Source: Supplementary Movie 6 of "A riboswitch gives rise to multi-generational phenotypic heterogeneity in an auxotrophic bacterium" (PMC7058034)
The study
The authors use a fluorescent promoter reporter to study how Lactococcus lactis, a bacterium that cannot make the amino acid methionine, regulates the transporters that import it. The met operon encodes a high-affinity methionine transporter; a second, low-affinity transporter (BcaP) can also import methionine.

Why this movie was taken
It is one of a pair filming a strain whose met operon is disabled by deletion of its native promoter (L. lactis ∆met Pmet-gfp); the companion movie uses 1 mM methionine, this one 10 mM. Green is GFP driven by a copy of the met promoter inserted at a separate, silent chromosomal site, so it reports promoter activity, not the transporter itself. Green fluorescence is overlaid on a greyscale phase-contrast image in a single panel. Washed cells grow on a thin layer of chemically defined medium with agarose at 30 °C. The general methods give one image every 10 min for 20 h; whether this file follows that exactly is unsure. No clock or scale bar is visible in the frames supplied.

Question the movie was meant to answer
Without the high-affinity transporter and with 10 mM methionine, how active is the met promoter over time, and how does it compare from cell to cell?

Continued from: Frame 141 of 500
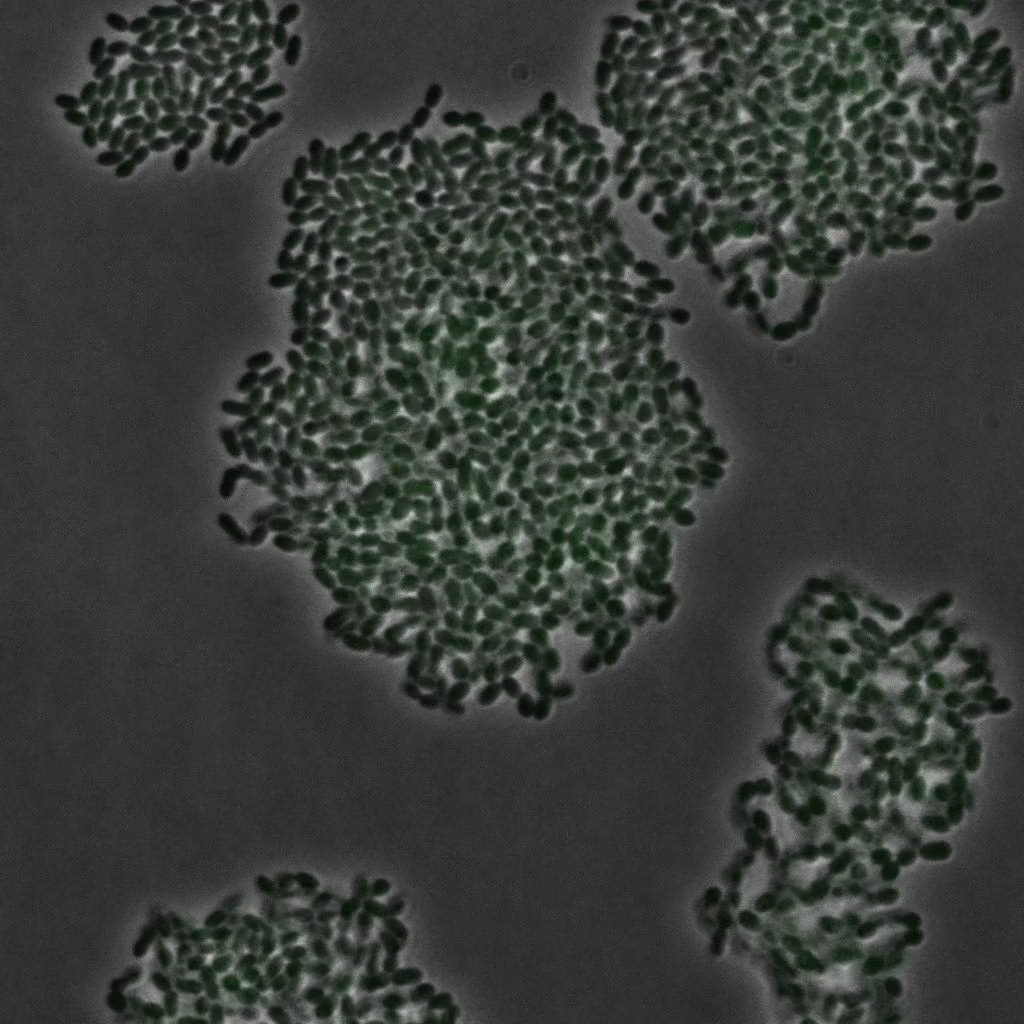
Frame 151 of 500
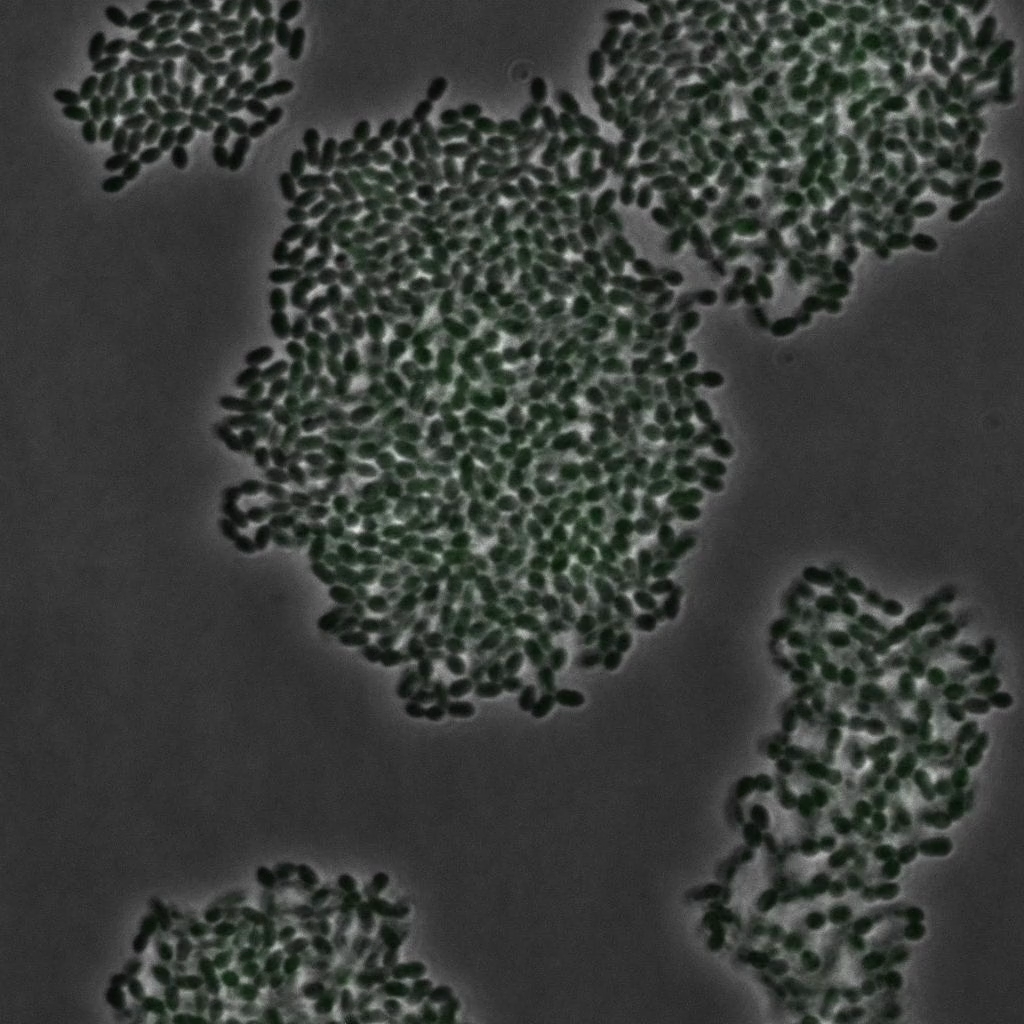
The families now expand only slightly, continuing the slowdown that began shortly before. The small family keeps nearly the same outline apart from a short chain pushed out, although it has free space, so crowding alone is a poor explanation. A shared nutrient may be running down or lactic acid building up; cells stacking or leaving the field could hide some growth.

GFP turns from rising to falling in nearly all families at once. It drops by about a seventh per cell, and total GFP falls too, so dilution by the few new cells cannot account for it: fluorescence itself is being lost. Acidification is a good candidate, because GFP in this species dims as the cytoplasm acidifies (PMC8719527); bleaching or turnover could add to it. The loss therefore says little about the met promoter, and methionine shortage is not supported.

Division still moves cells locally. A gap inside the sheet fills, the opened chain on its flank folds until its arms meet, and a marginal cell pair swings toward the neighbouring family, nearly enclosing a cell-free pocket.

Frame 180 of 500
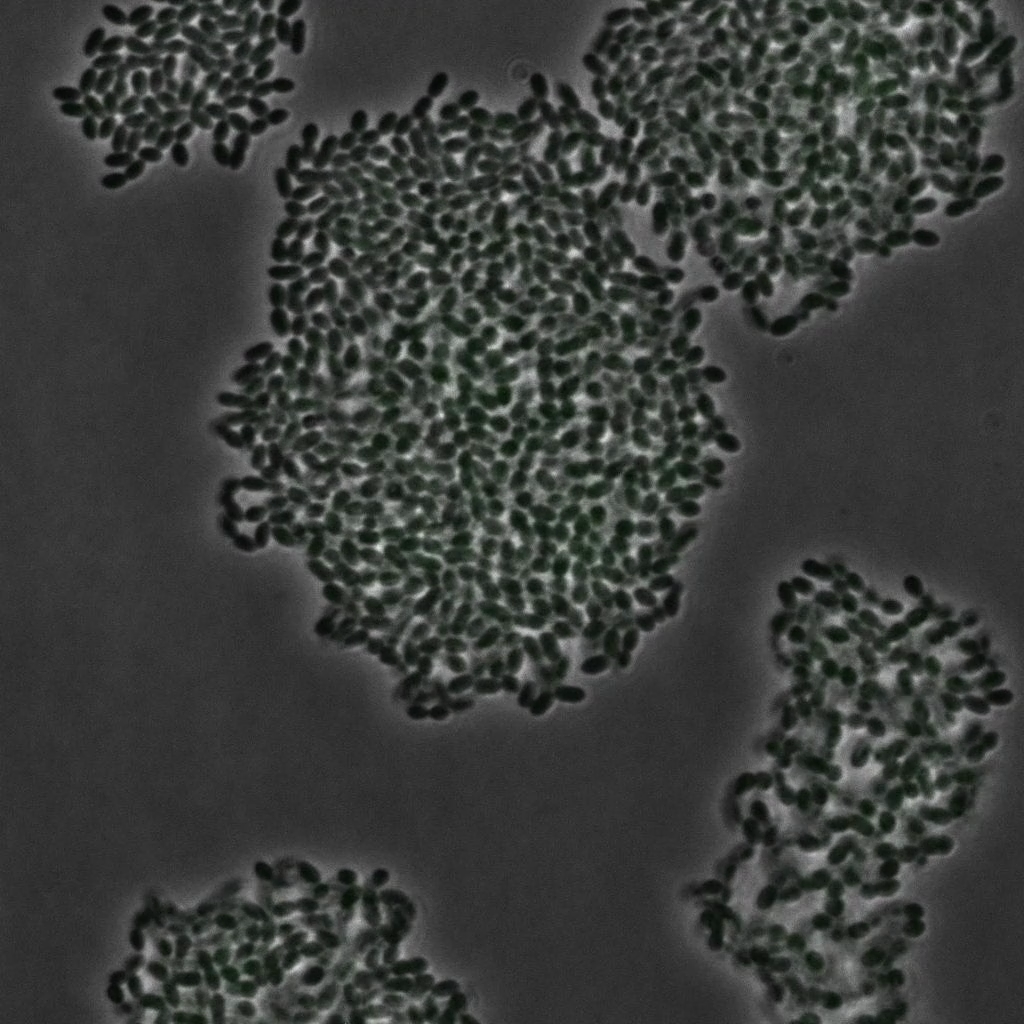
The families have almost stopped growing, so they are probably entering stationary phase. Over an interval about three times longer than the last, the small family adds hardly any cells despite open space, and the central sheet keeps nearly the same outline. Slowing in all families together points to a shared limit, probably accumulated lactic acid or a depleted nutrient; methionine is unlikely at 10 mM, since growth of this mutant tracks methionine only up to about 5 mM (PMC7375092). Cells stay phase-dark with no obvious lysis, so arrest fits better than widespread death. Modest rearrangement continues: small gaps open within the upper and lower families, probably as stacked cells settle or a few last divisions shift them.

GFP nevertheless falls by nearly a third in every family, not only in the brighter junction and lower-margin groups. The bright groups therefore lose more in absolute terms, but the relative differences between cells and families persist. With so little growth, dilution cannot explain this. Acid quenching, repeated-exposure bleaching or slow degradation are candidates. Any met promoter activity is too low to offset the loss, and arrested, acidified cells would report it poorly.

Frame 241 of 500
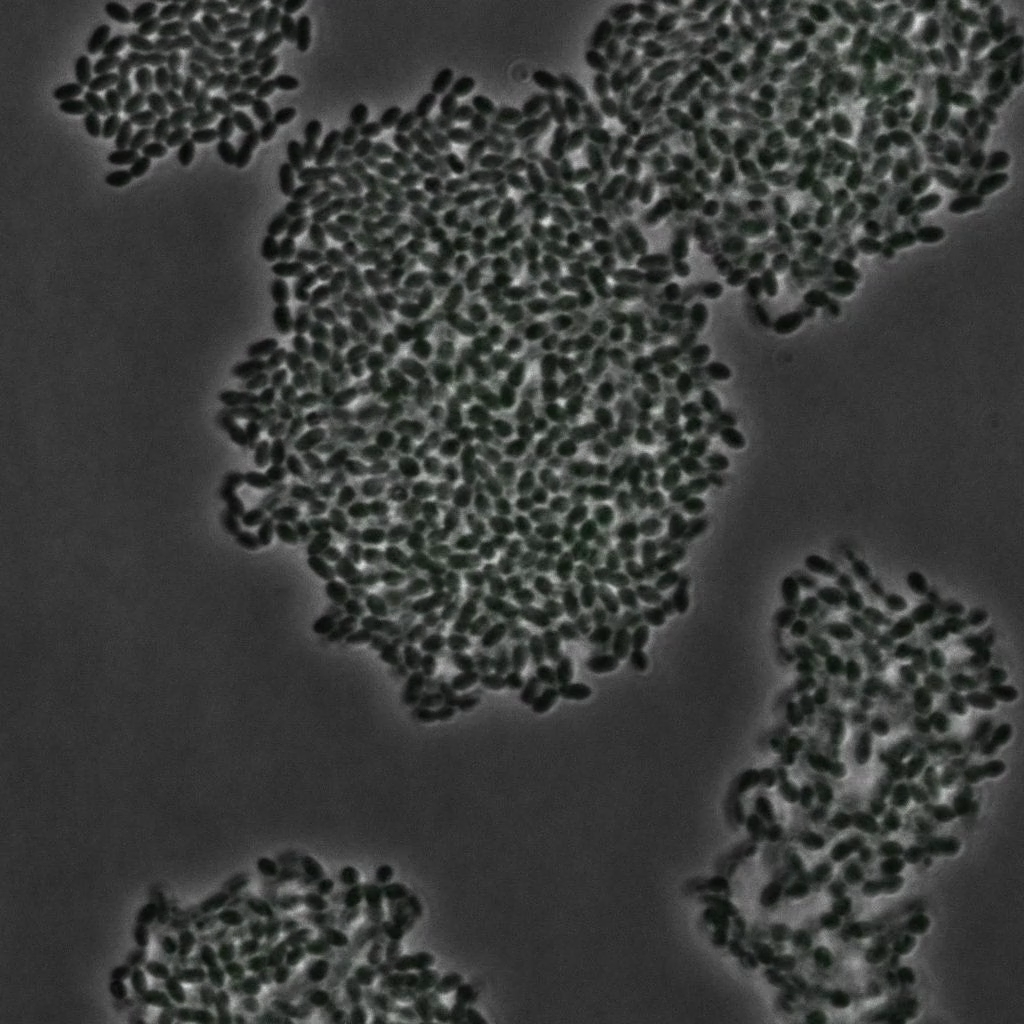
The cells remain in apparent stationary phase: over an interval twice as long as the last, even the small family with open space adds hardly any cells. Acid build-up or a depleted nutrient other than methionine is still the likeliest limit.

Local rearrangement continues. Cells move into the pocket between the central sheet and its upper neighbour, narrowing it, while a slit opens inside the sheet. With so little expansion, settling and tilting of stacked cells probably explain more of this than division does. Most cells stay phase-dark, so mass lysis is unlikely. One cell in the sheet's flank takes on a dark rim and pale centre by the middle of the interval and keeps it; it may stand end-on or have lost dense cytoplasm. One marginal chain in the family beside the sheet now looks unusually thin, from either shrinkage or tilting out of focus.

GFP falls by a further quarter or so in every family, so absolute differences shrink while relative ones persist. Loss without growth again points to bleaching, acid quenching or slow turnover exceeding any new synthesis. The met promoter shows no late induction, although this fading cannot prove that every cell has equally low promoter activity.

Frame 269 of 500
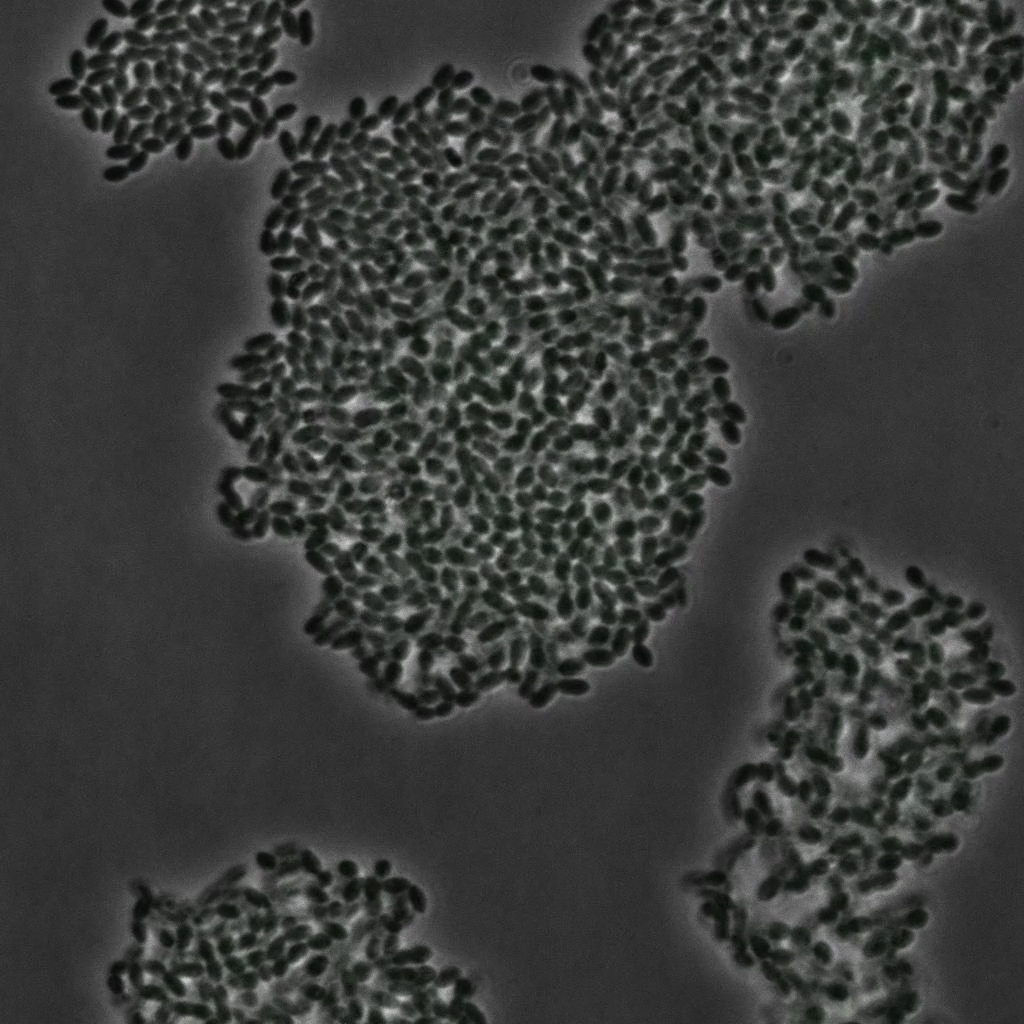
The cells remain in apparent stationary phase: no family visibly expands, although open space surrounds them. Most cells stay phase-dark and keep their shape, so they look arrested rather than lysing, still most simply explained by acid build-up or exhaustion of a nutrient other than methionine.

Arrested cells still shift position. The slit inside the central sheet persists for most of the interval, then closes as its neighbours rearrange, while small gaps open elsewhere, including near the lower margin. This exchange of gaps without net expansion fits settling and tilting better than sustained division. The thin marginal chain in the family beside the sheet has folded or tilted largely out of view, which makes reorientation likelier than simple shrinkage, though lysis there cannot be excluded.

GFP is now faint everywhere and still declining, by about a tenth over the interval. It is not equal: the small family glows about half as strongly as the central sheet and upper family, though differences in overlap contribute. No cell or lineage switches the met promoter on, but arrested cells may have little capacity to make new GFP, so this is weak evidence about their methionine status.

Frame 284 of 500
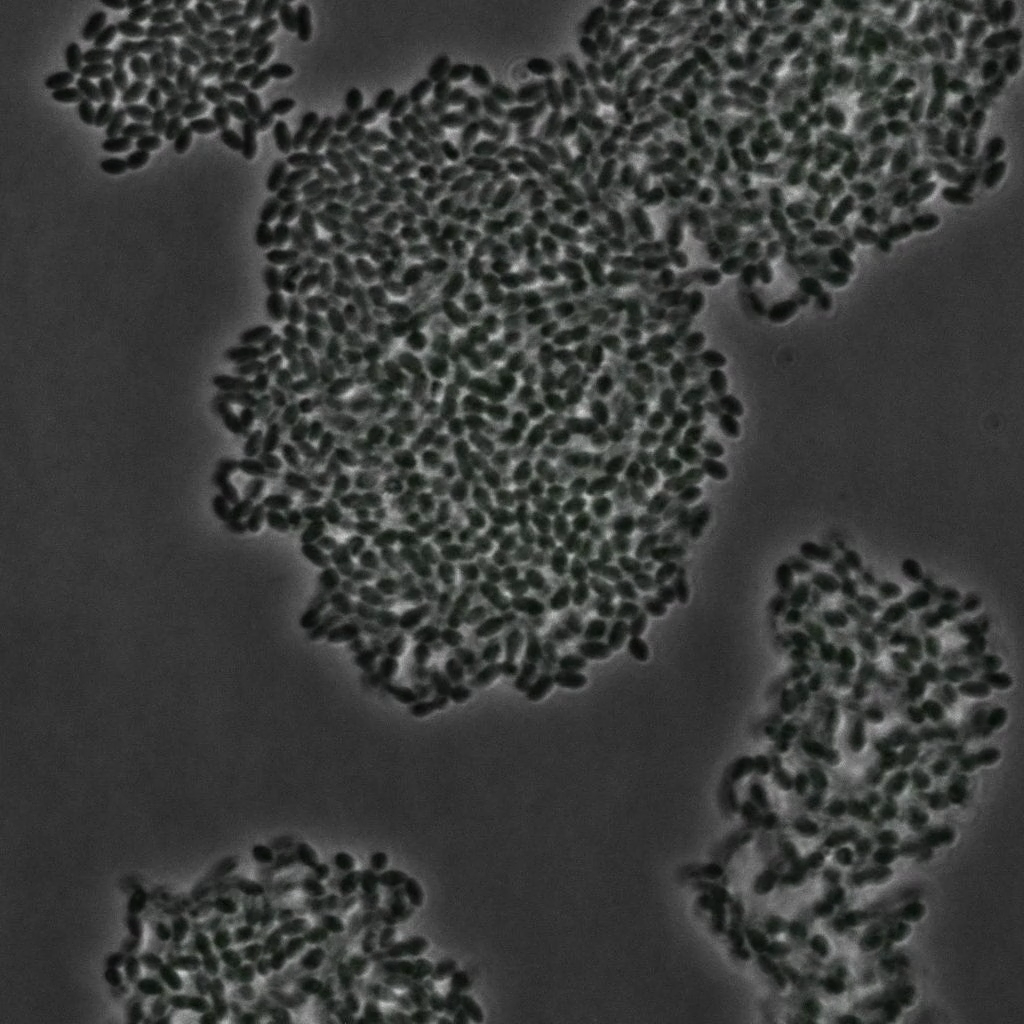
The families remain arrested, with no measurable expansion even where the small family borders open space. Growth limitation by acid or a nutrient other than methionine still fits best.

The main change is local. Early in the interval, a few cells in the flank of the central sheet lose their sharp, phase-dark outlines, leaving a pale, blurred patch with a bright slit that then persists. These cells probably tilted or slid out of the focal plane as their neighbours settled. Lysis of one or two is possible, because a cell that loses its dense cytoplasm also turns pale, but the loss does not spread and most cells stay dark. At the edge of the small family, a curled chain has also shifted into a tighter point without obvious new growth.

GFP fades slightly, keeps its differences between families, and no cell visibly induces the met promoter. That fits low activity, but arrested cells might be unable to make enough GFP to reveal a late response.

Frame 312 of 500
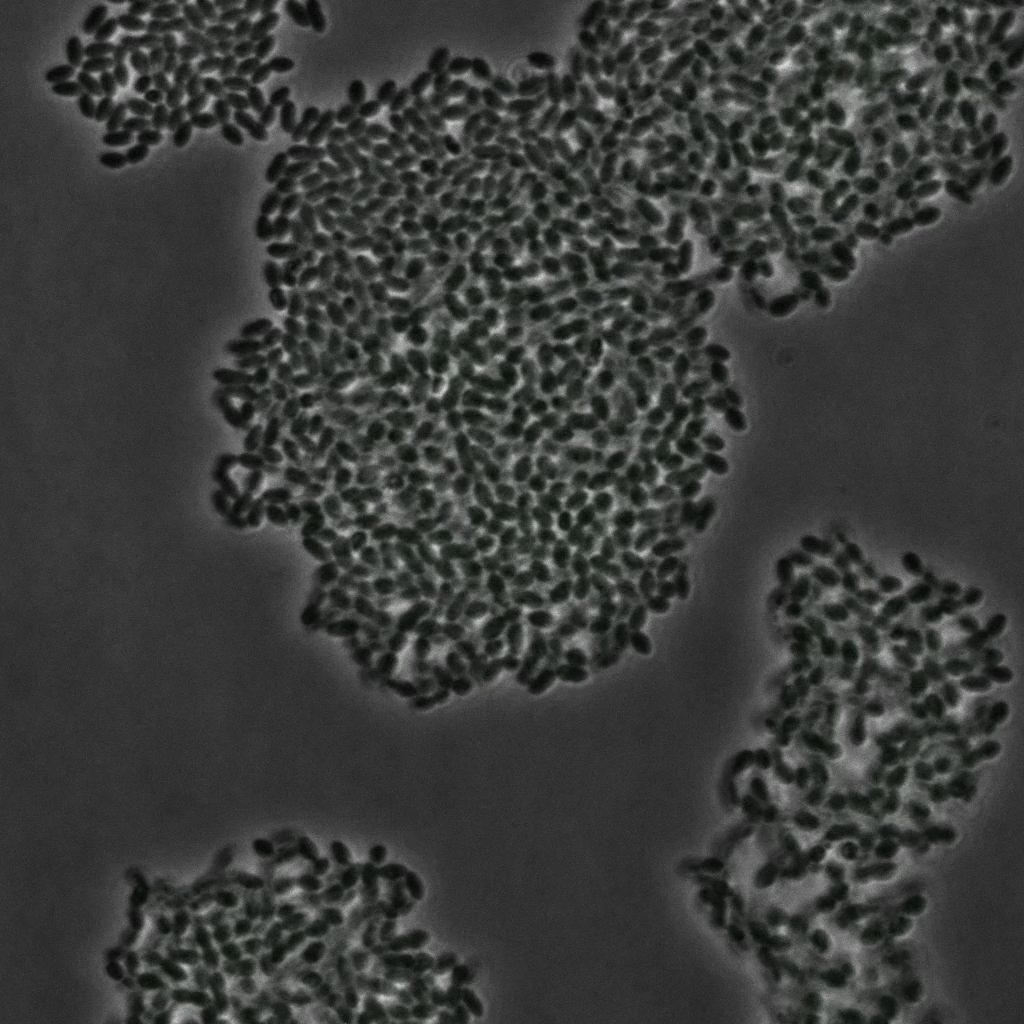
The families remain arrested: none expands measurably into open medium. Acid or exhaustion of a nutrient other than methionine remains the likeliest limit.

The cells still rearrange. The curled chain at the small family's edge unfolds and reaches the central sheet, so a few cells now bridge the two families; with so little growth, chain relaxation is the likeliest cause. A gap deep in the central sheet closes early in the interval as neighbouring cells shift, while another opens closer to its centre and persists. A small hole also appears inside the small family, beside a rounder, darker cell that is probably tilted upright. Gaps traded without net growth again fit settling better than division. A few cells show ring-like profiles, which suggests they lie end-on or out of focus; isolated damage is possible, but most cells remain phase-dark, so there is no sign of spreading lysis.

GFP fades by about another tenth, and no cell switches on. Continued loss without growth again points to bleaching, quenching or turnover. The met promoter shows no detectable late response, although arrested cells may be unable to report one.

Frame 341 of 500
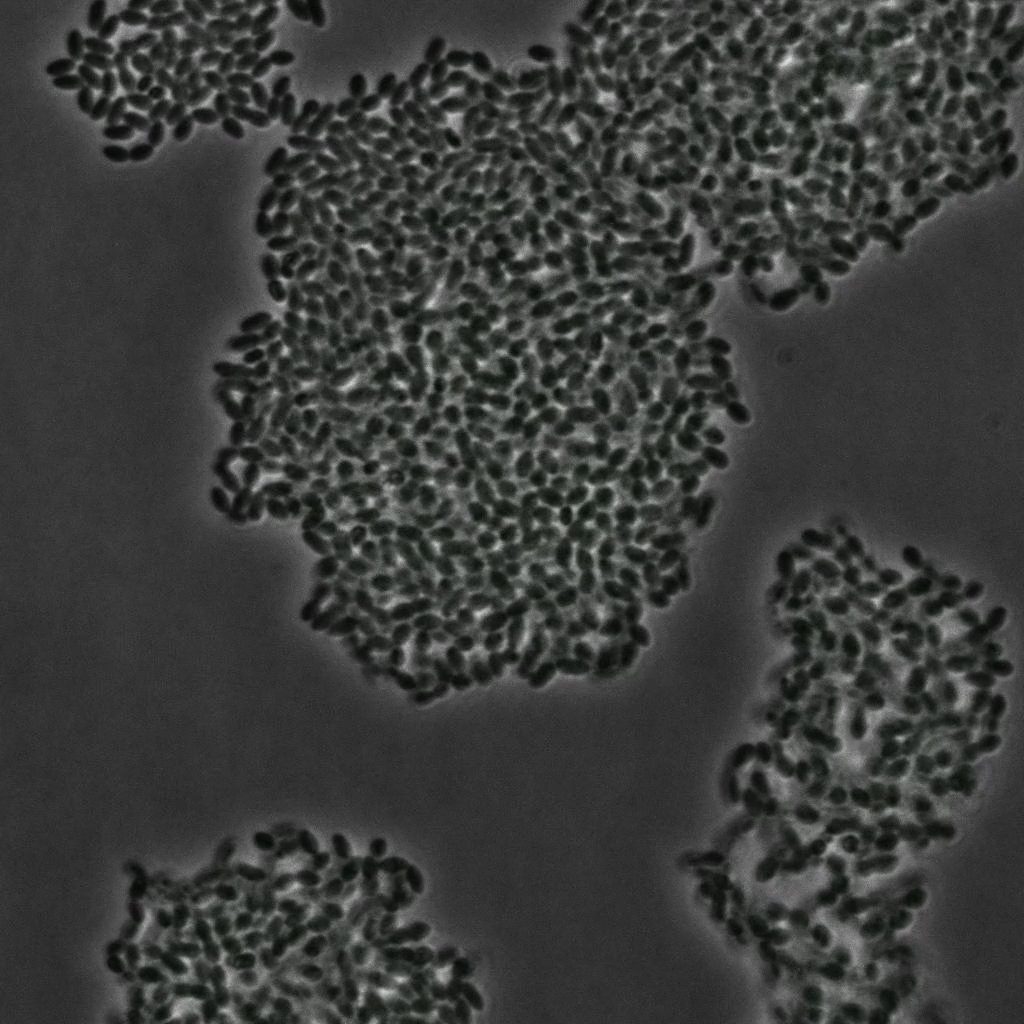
The families remain arrested: none expands measurably, and the small family still leaves the open space beside it unused. What moves is the packing of cells that are no longer multiplying. About midway through the interval, cells in the upper part of the central sheet part abruptly to open a bright slit, while a gap just below it shrinks as cells shift into it. A sudden, paired exchange like this fits a local slip under stored crowding stress, or stacked cells settling, better than steady division. Late in the interval the looped chain at the sheet's flank also draws tighter, and a gap in the upper family widens. Most cells stay phase-dark, so there is still no sign of spreading lysis.

GFP keeps fading slowly, by just under a tenth, with no cell switching on. The met promoter shows no detectable late response, with the same caveat that arrested cells may be unable to report one.

